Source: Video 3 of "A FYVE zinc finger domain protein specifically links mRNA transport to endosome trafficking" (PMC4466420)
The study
The authors work with hyphae of the corn smut fungus Ustilago maydis. They ask how messenger RNAs and the proteins bound to them are connected to membranes inside these long cells, and test a candidate protein, Upa1, by imaging, deletion and binding assays.

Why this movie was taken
It is a reference recording, to be compared with similar movies of Upa1-Gfp and of the RNA-binding protein Rrm4-Gfp. It shows a living hypha of laboratory strain AB33 expressing Pab1-Gfp, in which upa1 is not deleted. Pab1 is the poly(A)-binding protein, used as a marker for mRNA. Hyphal growth was induced by changing the nitrogen source. There is one panel, one Gfp channel, shown with inverted contrast, so darker means more fluorescence. Exposure is 150 ms per frame, 150 frames; the printed clock is in seconds and runs from 0 to 22.35 s. Scale bar 10 µm. No drug treatment is mentioned.

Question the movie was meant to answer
How is Pab1-Gfp distributed in the hypha, and how does its signal behave over time compared with Upa1-Gfp and Rrm4-Gfp?

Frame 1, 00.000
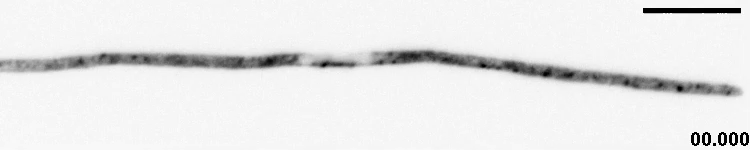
The hypha is one long polarised cell that must move material over tens of micrometres between its cell body and growing tip. In *U. maydis*, earlier work showed that kinesin and dynein carry early endosomes both ways along microtubules, and that Rrm4, with bound mRNAs and Pab1, rides on them. Pab1 coats poly(A) tails, so Pab1-Gfp reports mRNPs, but also any Pab1 not on moving mRNA. Upa1 is the candidate link between mRNPs and endosomes. It is intact here, so this recording gives the normal Pab1 pattern to set beside Upa1-Gfp and Rrm4-Gfp.

At time zero, Pab1-Gfp fills the cytoplasm almost to the tapered end in view, presumably the growing tip, and denser puncta stand out against this pool. Much Pab1 is therefore spread through the cytoplasm, as expected if most mRNA is free or being translated, while the puncta may be mRNPs gathered on endosomes. Midway along, a compartment several micrometres long excludes most Pab1 and squeezes the cytoplasm into a thin strip along one side; it is probably the nucleus or a vacuole, which this single channel cannot distinguish. One frame cannot show whether the puncta move; the following seconds should separate motor-driven carriers from stationary accumulations.

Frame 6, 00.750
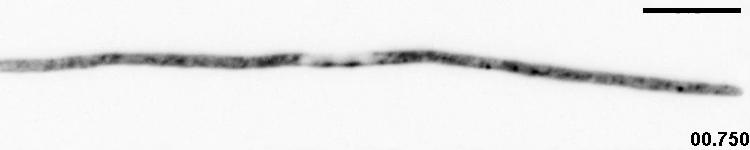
Pab1-Gfp particles are already moving both ways along the hypha while its overall distribution stays the same. Close to the presumed tip, a small punctum moves away from the apex, from about 1.4 to 2.6 µm behind it by 0.75 s. Another, about 8 µm back, advances nearly 1 µm tipward in the first 0.6 s. Both run at about 1.5–1.6 µm/s, near the 2 µm/s reported for endosomes in this fungus, so mRNPs on motor-driven carriers are the likely explanation, though each run is still short.

Strong puncta about 6.3 and 4.5 µm behind the tip hardly move, so they are paused, tethered or not on a motor. In the thin cytoplasmic strip beside the Pab1-poor compartment, one dense patch also stays nearly in place. From about 0.3 s a second condenses a few micrometres closer to the tip and creeps roughly half a micrometre tipward. It could be a slow carrier, but particles converging or drifting into focus would look similar. The large cytoplasmic pool probably hides weaker moving particles.

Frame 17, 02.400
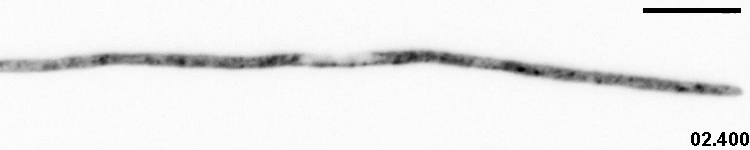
Pab1-Gfp particles now make sustained runs of several micrometres, the pattern expected of mRNPs on motor-driven endosomes. One advances from about 15.7 to 11.5 µm behind the tip by 2.4 s, at a steady 2.5 µm/s. A second leaves a slow phase about 26 µm back and settles into a similar tipward speed. The small punctum near the apex keeps travelling the other way at about 2 µm/s and reaches the stationary punctum about 4.5 µm behind the tip by 1.65 s, which then looks denser. Nearly constant speed in both directions within one cytoplasm rules out bulk flow as the main cause.

The dense patch in the thin strip beside the Pab1-poor compartment sends signal tipward by about 1.05 s, and by 1.35–1.5 s a streak bridges the former gap to the wider cytoplasm. A carrier may have crossed, but a spot already lay where the streak arrives, so merging could imitate movement.

The punctum about 6.3 µm behind the tip keeps its place and only fluctuates. The diffuse pool persists.

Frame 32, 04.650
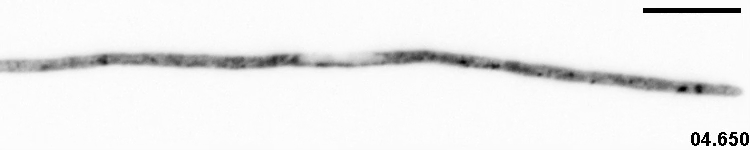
Pab1-Gfp carriers now follow one another toward the tip, while others travel back between them. Three particles advance in parallel at about 2.3–2.6 µm/s; between 2.4 and 4.65 s the first goes from about 11.5 to 6 µm behind the tip, the second from 17.5 to 11.5 µm and the third from 23 to 17.5 µm. Such long constant runs fit mRNPs on motor-driven endosomes far better than diffusion. The third passes a particle heading away from the tip, which covers about 3 µm from 2.7 to 4.05 s and then stops about 25 µm back.

A small, isolated punctum runs about 1 µm away from the tip, halts near 16 µm at 3.9–4.05 s and returns along its own path. It is therefore probably one carrier changing direction, as expected if kinesin-3 and dynein share an endosome or if it changes microtubule.

The stationary puncta about 4.5 and 6.3 µm behind the tip strengthen because moving signal reaches them: a particle from nearer the apex joins the first by about 3.9 s, and the leading tipward carrier reaches the second by 4.65 s. The diffuse pool remains dominant.

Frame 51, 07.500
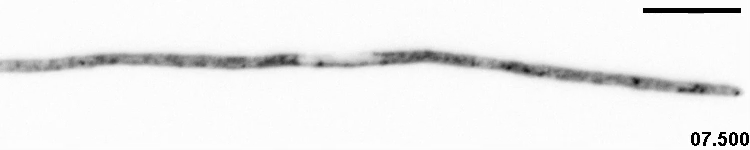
A Pab1-Gfp carrier now reaches the growing end of the hypha, so the system delivers mRNPs to the apex rather than only stirring them locally. This is the leading tipward particle of the earlier interval. It passes the stationary puncta about 6.3 and 4.5 µm behind the tip, fades somewhat, and from 6.9 s slows into a dense apical spot. Its run from about 16 µm back took some 6 s at 2.4 µm/s. In other work on this fungus microtubules near cell ends are uniformly oriented and kinesin-3 takes early endosomes to their plus ends (PMC5476193), so kinesin-3 is the probable motor here.

The next carrier advances from about 11.5 to 5 µm behind the tip. It meets a particle coming the other way about 8 µm back at 6.3 s; both continue, which explains the brief dense and divided signal there. It then crosses the 6.3 µm site near 7.0 s, making that site dense only while it passes, and the stationary punctum remains. A third carrier follows, reaching about 11 µm by 7.5 s.

The diffuse pool and Pab1-poor compartment are unchanged.

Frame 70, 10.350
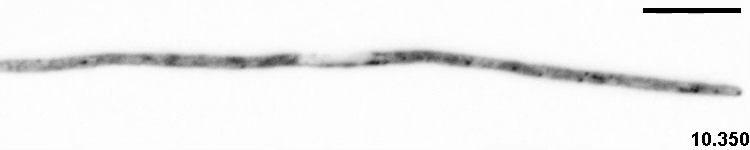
The apex now works as a turning point for Pab1-Gfp carriers. The apical punctum waits until about 8.1 s and eases back to 1.2 µm behind the tip by 8.7 s, where it overlaps a fainter carrier coming in. By 9.45 s one signal occupies the apex and stays there, while another travels back, reaching about 2.6 µm by 10.35 s. The simplest reading is that one carrier leaves as another arrives, though their identities cannot be separated during the overlap. Little Pab1 remains at the apex without a carrier.

The second tipward carrier never reaches the apex: it halts about 4 µm behind the tip near 9 s and then drifts back past 5 µm. The third runs from about 11 to 4.7 µm at a steady 2.2 µm/s, crossing the 6.3 µm site at about 9.5 s and leaving the stationary punctum behind. That site is therefore not a general stopping place.

Farther back, a dense particle runs tipward from about 22 to 15 µm at 2.5 µm/s, stretching after 9.9 s as if it held several carriers. It was already running before it met fainter particles going the other way, so this is passing traffic rather than a reversal.

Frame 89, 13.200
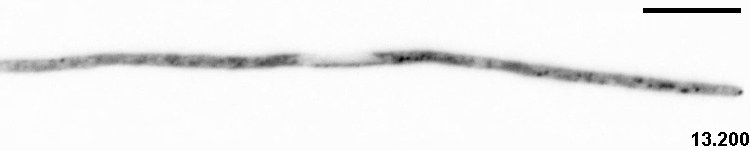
A Pab1-Gfp clump passes from the thin strip beside the Pab1-poor compartment into the wider cytoplasm on its tipward side, supporting the earlier suggestion that mRNPs cross this constriction. It moves at about 1.8 µm/s at first, slows to roughly 1.2–1.5 µm/s and has almost stopped by 12.6 s, nearly 3 µm from its position at 10.35 s. Its steady course, ending in a halt rather than spreading, favours a cluster of motor-driven carriers that then pauses or tethers. A small punctum enters the strip in the opposite direction between 11.4 and 12.3 s, so bulk flow is unlikely.

At the tip, the next carrier completes a run that began about 26 µm back. It stalls about 2.5 µm from the apex at 11.4–11.85 s, where it meets a carrier leaving the apex, then moves on and forms a dense apical spot by 13.2 s. Enrichment at the apex thus again comes and goes with individual carriers.

The carrier that halted about 4 µm behind the tip now travels back to 9.4 µm and passes the tipward dense particle, which reaches about 7.5 µm. This crossing traffic, over stationary puncta near 6 and 4.5 µm, explains the many puncta in this stretch.

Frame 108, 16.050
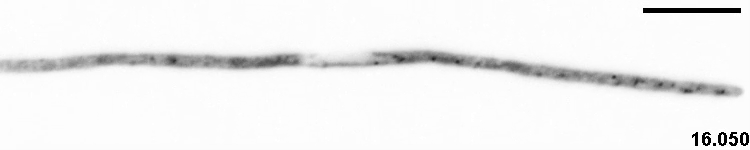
Pab1-Gfp now leaves the apex on what is probably the same early endosome that brought it there. The punctum waits within half a micrometre of the tip until about 14.2 s, eases back to 0.8 µm by 15.0 s and then moves off at up to about 1.7 µm/s, leaving the apex without a dense spot. In other filamentous fungi and *U. maydis*, dynein accumulates at microtubule plus ends and loads endosomes there for the return trip (PMC4148197), which would explain a wait followed by departure. This again suggests carriers turning around rather than mRNA being deposited.

Meanwhile the dense tipward particle runs about 4.4 µm from 13.65 s, averaging 1.9 µm/s. It overlaps a stationary punctum nearly 6 µm behind the tip, which remains afterward, so a moving carrier passed a paused one, though exchange of mRNPs is possible. The opposing particles meet about 2 µm behind the apex at 16.05 s.

The clump beyond the Pab1-poor compartment keeps a dense, stationary core while smaller puncta separate from it; one slips toward the strip from 15.0 s. In the strip itself, another punctum travels away from the tip at about 1.5 µm/s. Paused and running carriers therefore share this region.

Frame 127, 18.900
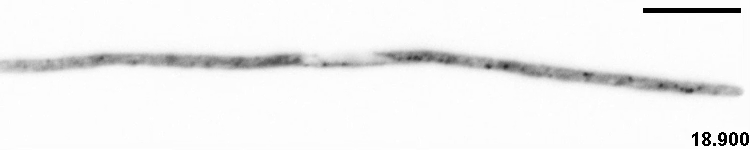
Pab1-Gfp now travels away from the tip through the thin cytoplasmic strip beside the Pab1-poor compartment, in a long, steady run. A compact punctum enters the strip's tipward end at 16.05 s and covers about 5 µm by 18.9 s, averaging 1.8 µm/s with little slowing. A second signal follows about 2 µm behind by 18.45 s. Such speed suits mRNPs on motor-driven endosomes and suggests that microtubules pass through the constriction. Direction does not reveal the motor here, because in this fungus microtubules are antiparallel toward the middle of the cell (PMC5476193).

Just beyond the strip, the stationary core of the earlier clump stays in place until about 18.15 s, then moves 0.6–0.8 µm tipward, so its long pause was reversible.

Near the apex, a dense carrier heads back from the place where the opposing particles met, and no comparably dense signal goes on to the tip. Both may be returning together, or the tipward one turned short of the apex. The carrier pauses about 4.3 µm behind the tip around 18 s and reaches the stationary punctum near 5.5 µm by 18.9 s, which is why that site looks strong. Farther back, a tipward particle passes one heading away and halts about 8.3 µm behind the tip by 18.0 s.

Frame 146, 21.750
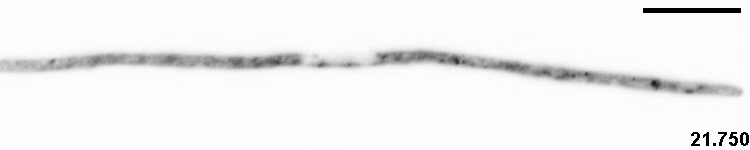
The Pab1-Gfp carrier returning from near the apex continues toward the cell body, passing over the stationary punctum about 5.5 µm behind the tip and leaving it in place. It slows about 6.5 µm back at 19.65–19.95 s, then runs at 1.6 µm/s until 20.85 s. Dynein is the likely motor this close to the tip. It then nearly stops on reaching the tipward particle that had halted about 8.4 µm back, forming one compact, dense spot about 9 µm behind the tip by 21.75 s. Carriers that arrived from opposite directions have thus come together; clustering and true fusion would look the same here. From about 20.85 s, a small punctum appears on the cell-body side of this spot and moves away at up to about 2 µm/s, so the group may also release carriers.

Ahead of it, another punctum travels steadily in the same direction, from about 11.5 to 16 µm behind the tip at 1.6 µm/s. Beyond the Pab1-poor compartment, signal from the formerly stationary clump moves off both ways, about 4–5 µm tipward and about 2.5 µm back toward the compartment, so the group splits or two carriers part. The diffuse pool remains dominant.

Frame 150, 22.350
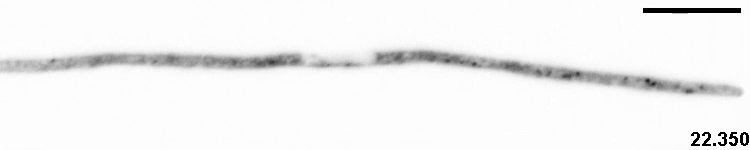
The compact Pab1-Gfp spot about 9 µm behind the tip now separates into at least two particles, so it was a temporary cluster of carriers. This makes complete endosome fusion, left open in the last note, unlikely. The two cores are barely resolved at first but lie roughly 0.7 µm apart by 22.35 s. The leading one moves toward the cell body at about 1 µm/s, below running speed, while the other creeps after it more slowly. Separate motor engagement, probably by dynein on different carriers, would explain this, although fission of one endosome could look similar.

The puncta about 4 and 5.5 µm behind the tip stay in place, so neighbouring mRNPs still differ in mobility.

The recording ends with Pab1 mostly diffuse and a minority in puncta that run both ways, pause and cluster. That fits mRNPs on endosomes, but without an endosome marker or the Upa1 and Rrm4 movies, shared carriers remain an inference.

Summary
The hypha keeps most Pab1 in a diffuse cytoplasmic pool and moves a minority in particles that run both ways for the whole recording. In other work on this fungus, mRNPs with Rrm4 and Pab1 ride early endosomes along microtubules with kinesin and dynein (PMC10688622), and the behaviour here fits that. Successive carriers ran tipward at about 2.2–2.5 µm/s: one from 16 µm back reached the apex by 7 s, another covered about 26 µm and arrived at 13.2 s. Apical signal then left again (after about 8.1, 10.5 and 14.2 s), and return runs were somewhat slower, about 1.2–1.8 µm/s. One small punctum reversed at about 4 s. Carriers also crossed the narrow strip beside the Pab1-poor compartment in both directions. Puncta about 4.5 and 5.5–6.3 µm behind the tip stayed nearly fixed while carriers passed over them; other carriers paused, grouped and separated, as at 22.35 s. Overall signal fell by nearly a quarter, probably from bleaching, but its distribution held.

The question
The movie clearly shows how Pab1-Gfp is distributed: throughout the cytoplasm, nearly to the apex, largely excluded from one long compartment, with denser puncta. It also shows its behaviour: long runs both ways (best at 0.75–6.9, 1–13.2 and 16.05–18.9 s) beside paused particles. Roughly a tenth of the signal rises above its smooth local background, counting stationary puncta, so the moving share is small; weak particles stay hidden. Beside the study's Rrm4-Gfp and Upa1-Gfp recordings, Pab1-Gfp shows the same kind of bidirectional runs but a much larger diffuse pool, as expected if many Pab1-bound mRNAs are not on carriers. In the companion Pab1-Gfp recording without Upa1, comparable long runs are hard to find, which supports a role for Upa1, although that is one cell of different shape. Similar movement does not prove shared carriers; co-labelling would.

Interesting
1. Pab1 carriers cross a strip of cytoplasm squeezed beside a compartment about 7–8 µm long, which suggests that microtubules pass through it. Two-way passage is fairly secure; whether the compartment is nucleus or vacuole is unknown. Nuclear, vacuolar and tubulin markers imaged with Pab1 would settle this.

2. Nearly fixed puncta persist 4–6 µm behind the tip and brighten as carriers pass. They could be tethered mRNPs, parked endosomes or places where mRNPs are exchanged. Confidence is high that carriers pass them, low for what they are. Longer recordings of many hyphae with endosome and tubulin markers, and bleaching of one punctum, would show whether they exchange Pab1.

3. The apex is a turning point: Pab1 signal arrived about three times, waited one to two seconds and left again. Carriers may load dynein there without unloading much mRNA. Confidence is fairly high for arrival and departure, lower for which carrier leaves when two overlap, and low for the cargo's fate. Tracking a single tagged mRNA with an endosome marker, and inactivating a conditional dynein mutant, would test this.

